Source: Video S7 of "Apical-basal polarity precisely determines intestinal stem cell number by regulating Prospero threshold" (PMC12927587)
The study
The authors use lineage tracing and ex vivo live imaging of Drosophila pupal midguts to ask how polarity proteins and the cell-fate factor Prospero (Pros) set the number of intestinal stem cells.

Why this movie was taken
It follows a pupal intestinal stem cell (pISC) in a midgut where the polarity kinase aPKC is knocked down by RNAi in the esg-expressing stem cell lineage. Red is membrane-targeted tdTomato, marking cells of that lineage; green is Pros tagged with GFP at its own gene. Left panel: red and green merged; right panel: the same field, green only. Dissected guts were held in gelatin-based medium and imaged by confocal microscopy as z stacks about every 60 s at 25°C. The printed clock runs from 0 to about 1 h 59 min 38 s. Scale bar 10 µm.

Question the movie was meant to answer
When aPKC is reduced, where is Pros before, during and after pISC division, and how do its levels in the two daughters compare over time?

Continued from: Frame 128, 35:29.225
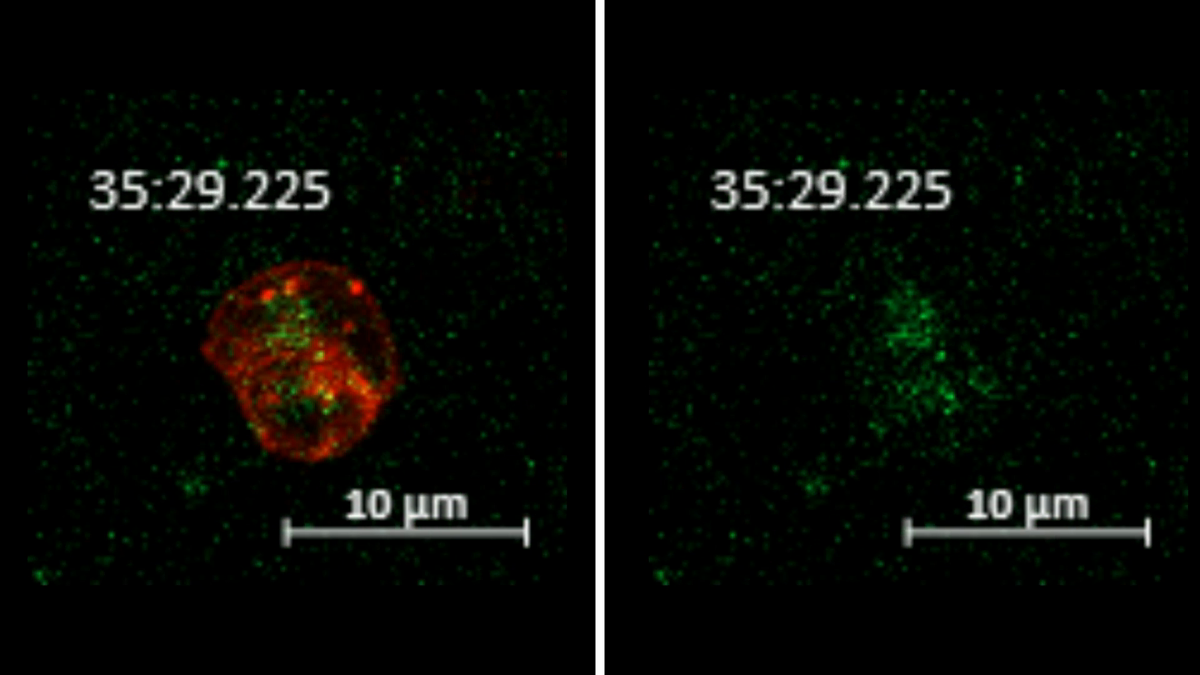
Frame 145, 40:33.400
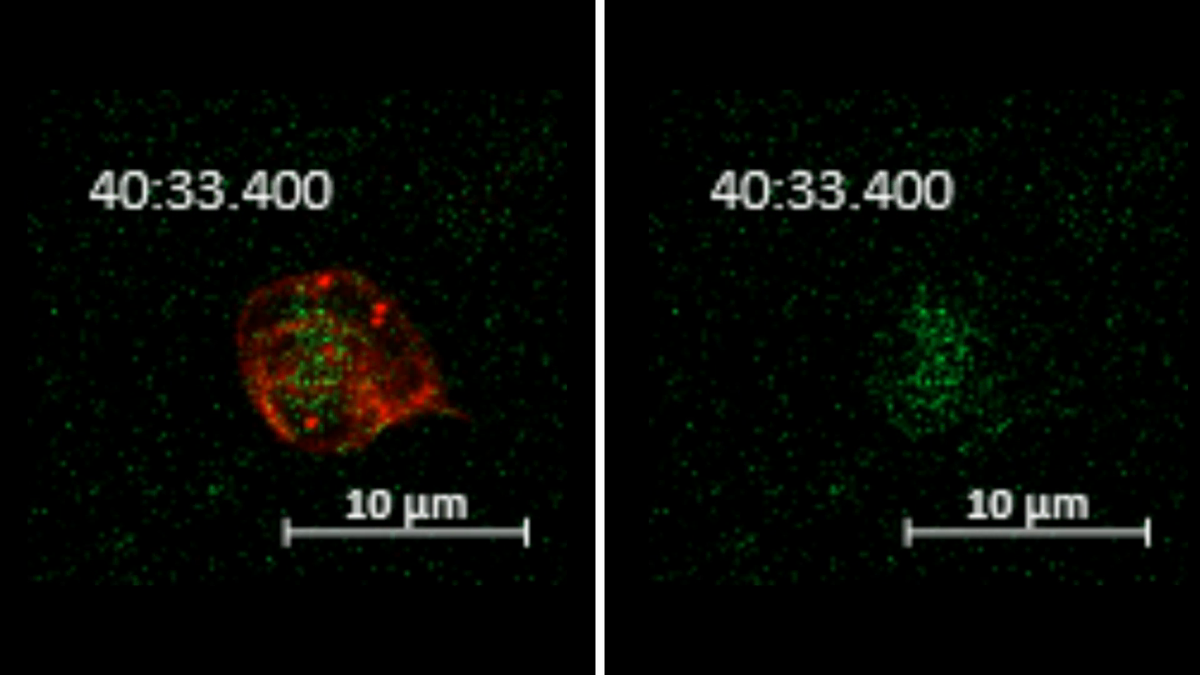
The daughters are probably sliding over one another, and Prospero is clearly in both, which argues against strict segregation to one cell. At about 36–38 min, Pros-GFP occupies the membrane-poor zones of both daughters, with the first daughter's pool still about a quarter to two fifths brighter, its smallest lead so far. By 40 min the two pools have merged into one slightly brighter patch, much of it inside the curved tdTomato outline of the sister. That outline has moved across the first daughter, so the nuclei may overlap in depth. The patch therefore need not mean Prospero has moved between cells, nor does it show that the sister has overtaken its neighbour. Overlap cannot explain the slow rise in the pair's total Pros-GFP, which is better accounted for by new synthesis in one or both daughters.

The first daughter also appears to extend a tapered process beside the junction. It grows from an angular corner at 37 min to a thin point about 2 µm long by 38, and persists through 40. Its shape suggests actin-driven protrusion or an adhesion under tension rather than a rounded, pressure-driven bleb.

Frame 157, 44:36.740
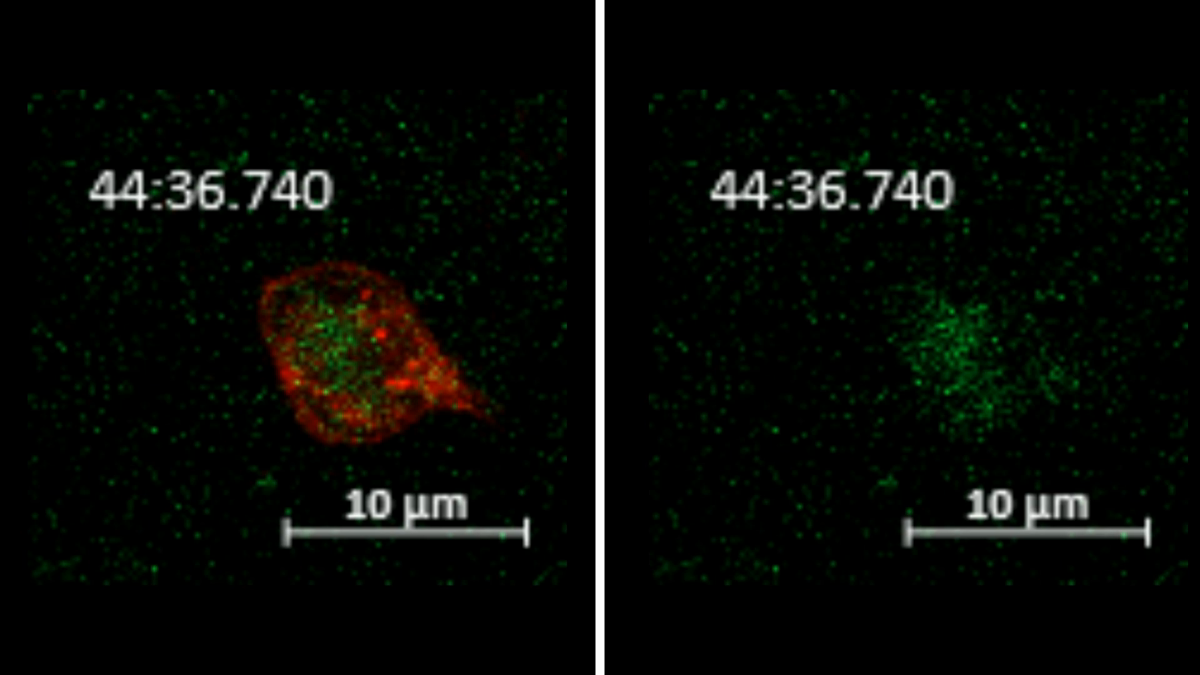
The daughter pair is becoming polarised in shape, as its thin process widens into a tapered extension with a base about 2 µm across. The process has lasted more than six minutes and tdTomato-rich membrane gathers at its base, which fits actin-driven protrusion or adhesion under tension, and no longer a transient bleb. The pair also moves about 1 µm toward that side, possibly pulled by the process, though tissue drift would look similar. With the partition no longer clear, the process cannot be securely assigned to the first daughter, as I suggested earlier.

Pros-GFP separates into two patches at about 41 min, supporting my reading that the merged patch at 40 min was two overlapping pools. By about 43 min one pool, roughly 2–3 µm across in a membrane-poor zone, is clearer, with weaker signal beside it; by 44 min that signal again blends into the main patch. Prospero is therefore probably still nuclear, but overlapping daughters and faint signal prevent ranking their levels.

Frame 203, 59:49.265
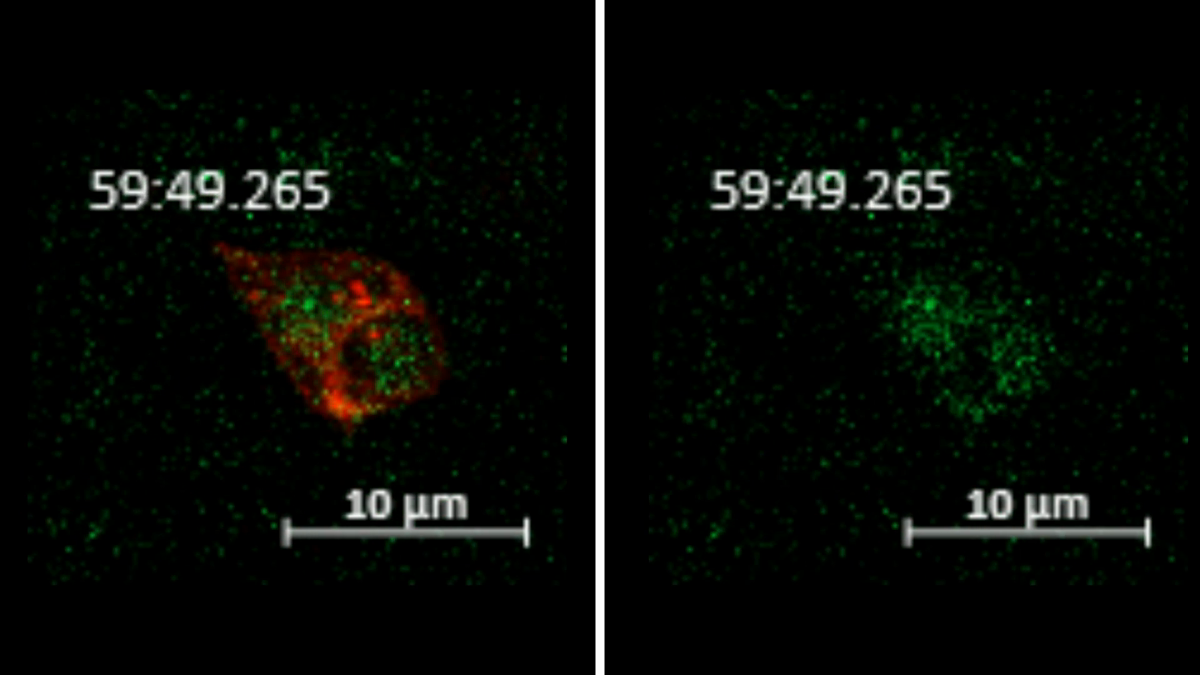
The two daughters now each hold a distinct Prospero pool, and the amount of Prospero in the pair has grown. Pros-GFP is largely one blended patch until about 50 min, then separates, and from 55 to 60 min it occupies two membrane-poor zones, probably the nuclei, with tdTomato-rich membrane between them. The daughters have probably slid or rotated out of overlap, so the split need not mean Prospero moved. The pool nearer the new process is brighter at nearly every minute from 51 to 60 min, on average about 1.4-fold, so both daughters have inherited or built up Prospero but probably not equally. Total Pros-GFP is now about 2.5 times its level in the undivided cell and one and a half times that at 25–30 min, although tdTomato has bleached by half. Focus or overlap could not sustain so gradual a rise; new synthesis is the likeliest cause.

The pair also exchanges one protrusion for another. At about 45–46 min thin processes point from opposite ends; the older one shortens to a blunt corner by 47 min. The newer one is clear from 48 to 51 min, is blunt at 52–54 min, and grows again from about 56 min to a tapered point that persists to 60. This fits repeated actin-driven probing by one daughter, though tension from adhesions could also shape it.

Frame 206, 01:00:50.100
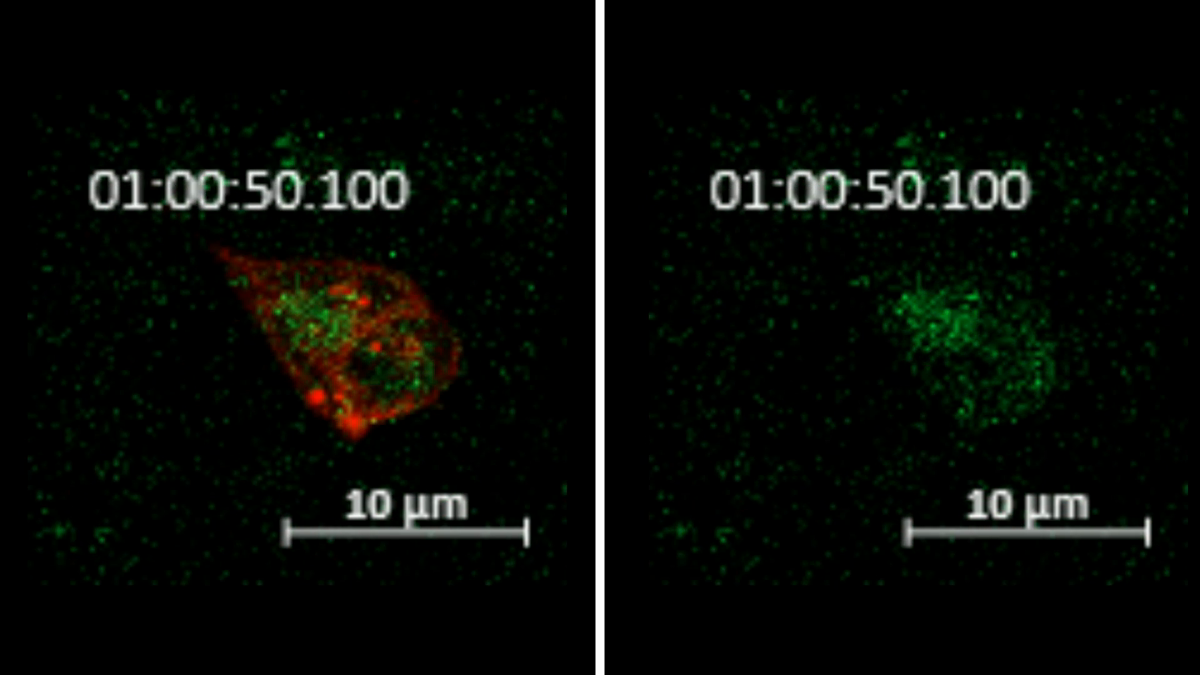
Both daughters keep their own Prospero pool, and the daughter bearing the thin process now looks clearly richer. Its Pros-GFP fills a compact patch about 3 µm wide in its membrane-poor zone, while the sister's signal is more diffuse and lies toward its outer side. Their difference, nearly twofold here, is larger than the roughly 1.4-fold of the preceding minutes. One minute is short for new synthesis to cause that extra step. The sister's membrane-poor zone also looks smaller, with tdTomato-rich membrane now crossing part of it, so its nucleus has probably tilted or moved partly out of focus. The direction of the difference is unchanged, so I read a modest real inequality that focus exaggerates at this minute.

The dense membrane at the end of the contact opposite the process has resolved into separate large puncta, one about 1 µm across at the cell edge. Endosomes clustered there probably moved apart or fused, since vesicle traffic can do this within a minute. The process keeps its length with a finer tip, consistent with a sustained protrusion or an adhesion under tension.

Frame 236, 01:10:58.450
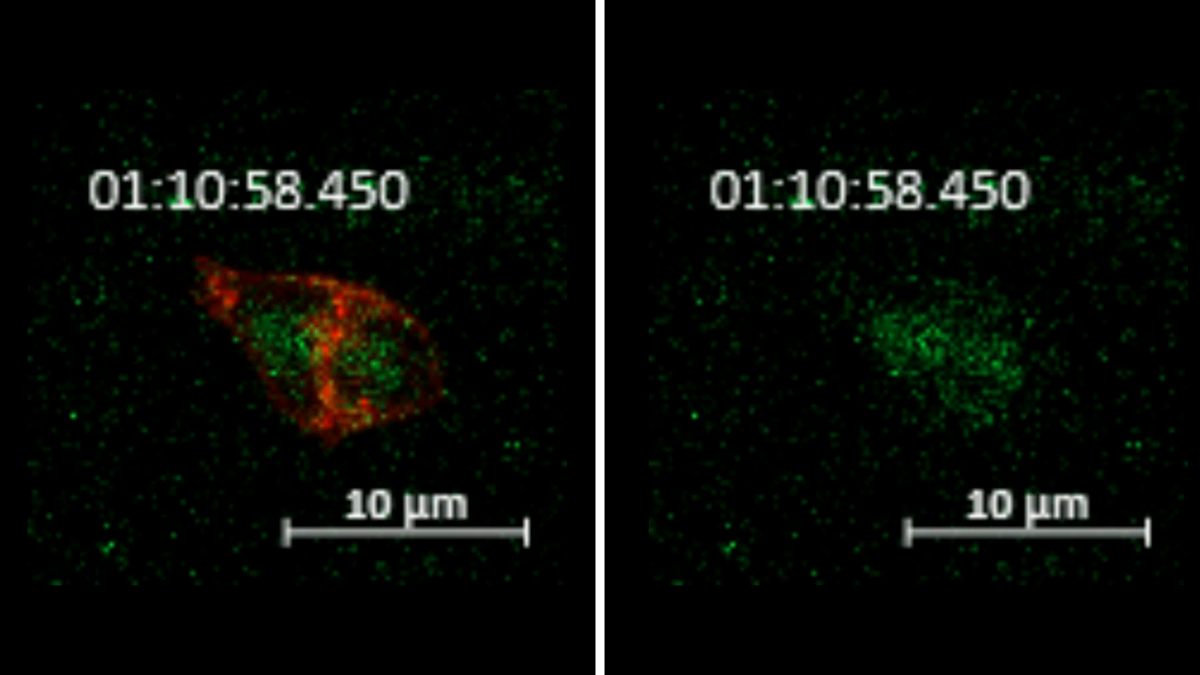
The two daughters have become clearly separate neighbours, and both keep Prospero in their probable nuclei. The process-bearing daughter holds a denser Pros-GFP patch in every minute from 62 to 69 min, on average about 1.7-fold, so its advantage is sustained. At 71 min the sister's pool is momentarily closer, about four fifths as bright, as a small change in nuclear position or focus could produce. Total Pros-GFP in the pair has stopped climbing: after rising for about 45 min following the probable division it is nearly level here, so synthesis and loss may now balance.

The contact between them matures or turns edge-on. Until about 69 min it curves around the rounder sister, as if the process-bearing daughter cups it; by 71 min it is straighter, continuous and tdTomato-rich. More even cortical tension or added adhesion could flatten it, though rotation would look similar. The process has now lasted about 15 min since it regrew, with membrane gathering near its tip, favouring a sustained protrusion or anchorage. The sister's short spike at about 64–66 min is withdrawn.

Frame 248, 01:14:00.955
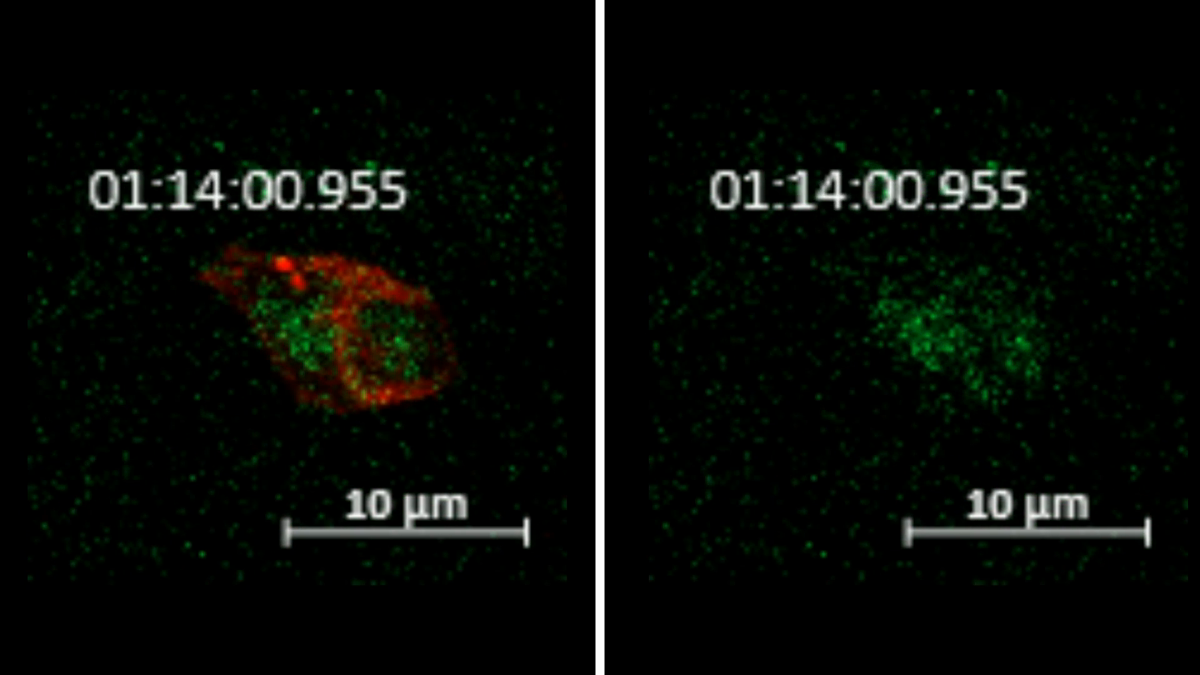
The process-bearing daughter is probably moving membrane vesicles between the contact and its process. One bright tdTomato punctum lies beside the contact at 72 min; by 73 min an elongated patch about 1.5 µm long has joined it along the cortex, and by 74 min two puncta sit 1–2 µm closer to the process base. Endosomes carried along the cytoskeleton would move this far in a minute or two, though I cannot be sure these are the same vesicles throughout. The process forks into two short points by 72 min and is blunter by 74, so its tip is still remodelling.

The contact curves around the rounder sister again from 72 min, so the straightening at 71 min was transient or a rotation, and does not show maturation.

Both daughters keep Pros-GFP in their probable nuclei. The process-bearing daughter's pool is again the denser, about 1.6-fold in each of these three minutes, so the near-equality at 71 min did not last and a modest real difference is likely. Prospero is nevertheless clearly not confined to one cell, and neither pool is rising over these minutes.

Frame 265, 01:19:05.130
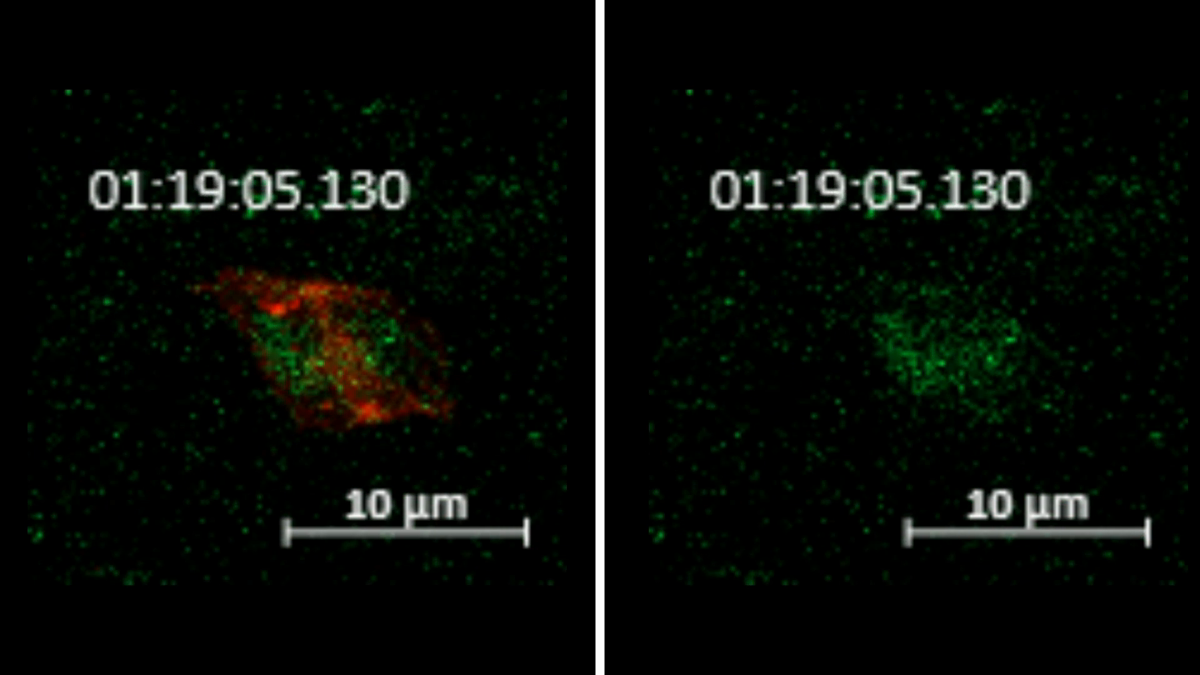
The contact between the daughters is probably tilting as they settle against each other. At 75 min tdTomato draws a nearly complete ring around the sister. From 77 min that ring gives way to a diffuse band 1–2 µm wide between the two nuclear zones, as a slanted contact would look, though added membrane there is possible. The sister also forms a pointed corner roughly opposite its neighbour's process, visible at 76 min, blunter at 77–78 and sharp again at 79. The pair therefore tapers at both ends, suggesting opposed protrusions or adhesions under tension.

The two puncta near the process merge or overlap by 75 min, then shift back toward the contact by 77–78, which fits back-and-forth vesicle movement better than transport in one direction.

Both daughters retain Pros-GFP in probable nuclei. The process-bearing daughter is denser at 75–76 min, and the difference narrows to about 1.3-fold by 79 without a clear rise in either, so Prospero remains shared but slightly uneven.

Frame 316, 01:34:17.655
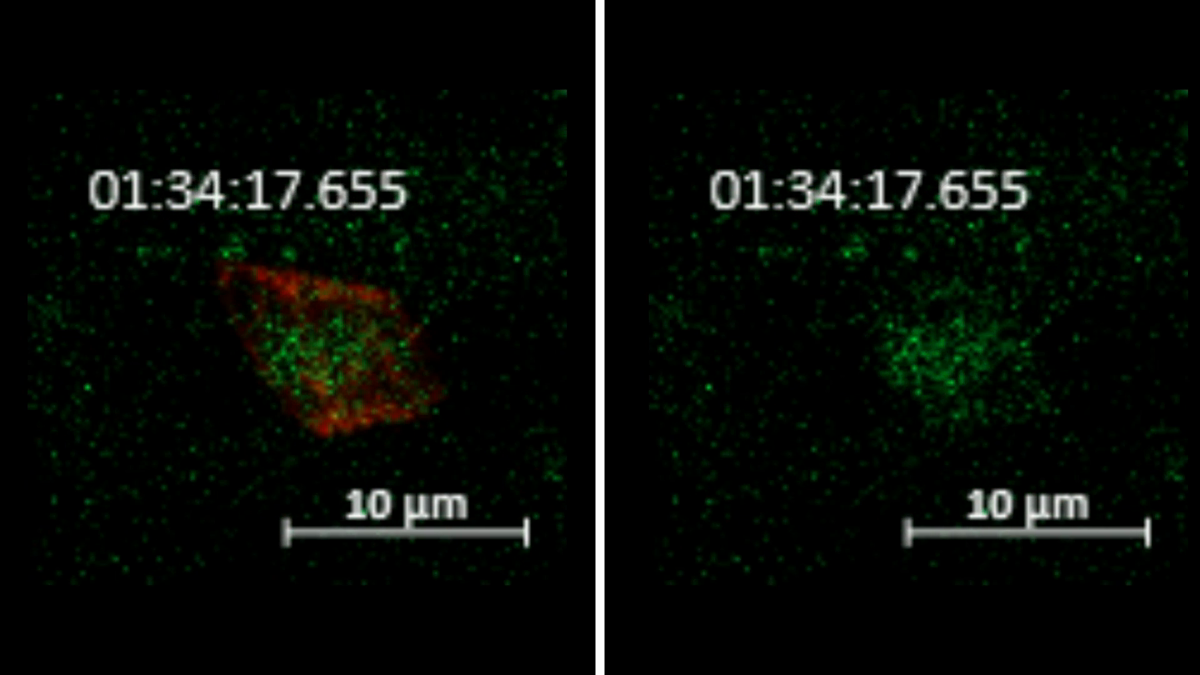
The daughters are probably sliding or tilting over each other again, and Prospero stays shared, with the process-bearing daughter keeping the larger pool. At about 81 min a distinct tdTomato partition separates the two Pros-GFP pools, which then differ only about 1.2-fold, and the sister is rounded. From 82 to 91 min the process-bearing daughter's pool is about one and a half times denser, while tdTomato-rich membrane increasingly crosses the sister's zone. By 94 min the partition is no longer resolved and the pools blend into one central patch, much as at 40 min. Overlapping nuclei explain this better than daughters fusing or Prospero moving between them, and fading tdTomato also makes a partition harder to see. Tilt may exaggerate the sister's dimness, but the difference has kept one direction since the two pools were first resolved. Nearly 80 minutes after the probable division, the pair's total Prospero holds the plateau it reached at about 60 min.

The pair becomes a straight-sided rhomboid, its opposite corners persisting, which suggests cortex stretched between adhesions. The bright puncta near the process have dispersed into smaller ones along one flank by 94 min.

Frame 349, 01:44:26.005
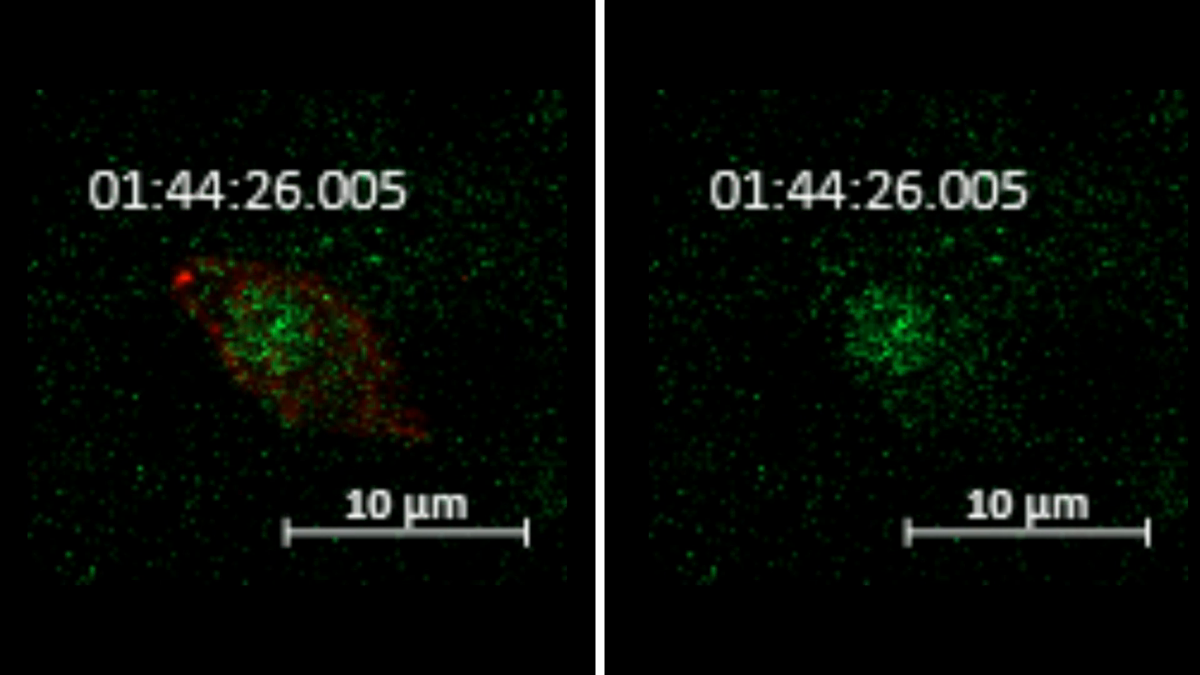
The daughters are probably still stacked over one another, stretching along a shared axis while a single Prospero pool dominates the view. Pros-GFP stays in one blended central patch until about 102 min. By 104 min it is a compact, roughly 3–4 µm zone nearer one tapered end, probably the process-bearing daughter's nucleus, with only diffuse signal beyond it. No partition or second nuclear pool is resolved, but membrane tdTomato has bleached to about a quarter of its starting level, so a missing partition means little. The sister may hold less Prospero, as at earlier times, or her nucleus may lie beneath or outside the sharp focal range. Total Pros-GFP is unchanged, so tighter packing and not new Prospero explains the patch.

The pair lengthens from about 10.5–11 to 12 µm and narrows slightly. The end opposite the Prospero patch is blunt at about 101 min, then tapers into a short process by 104, fitting protrusion or tension from adhesions. Bright tdTomato puncta change position from minute to minute, and one sits at the other tip by 104, consistent with mobile endosomes, though I cannot track individual vesicles.

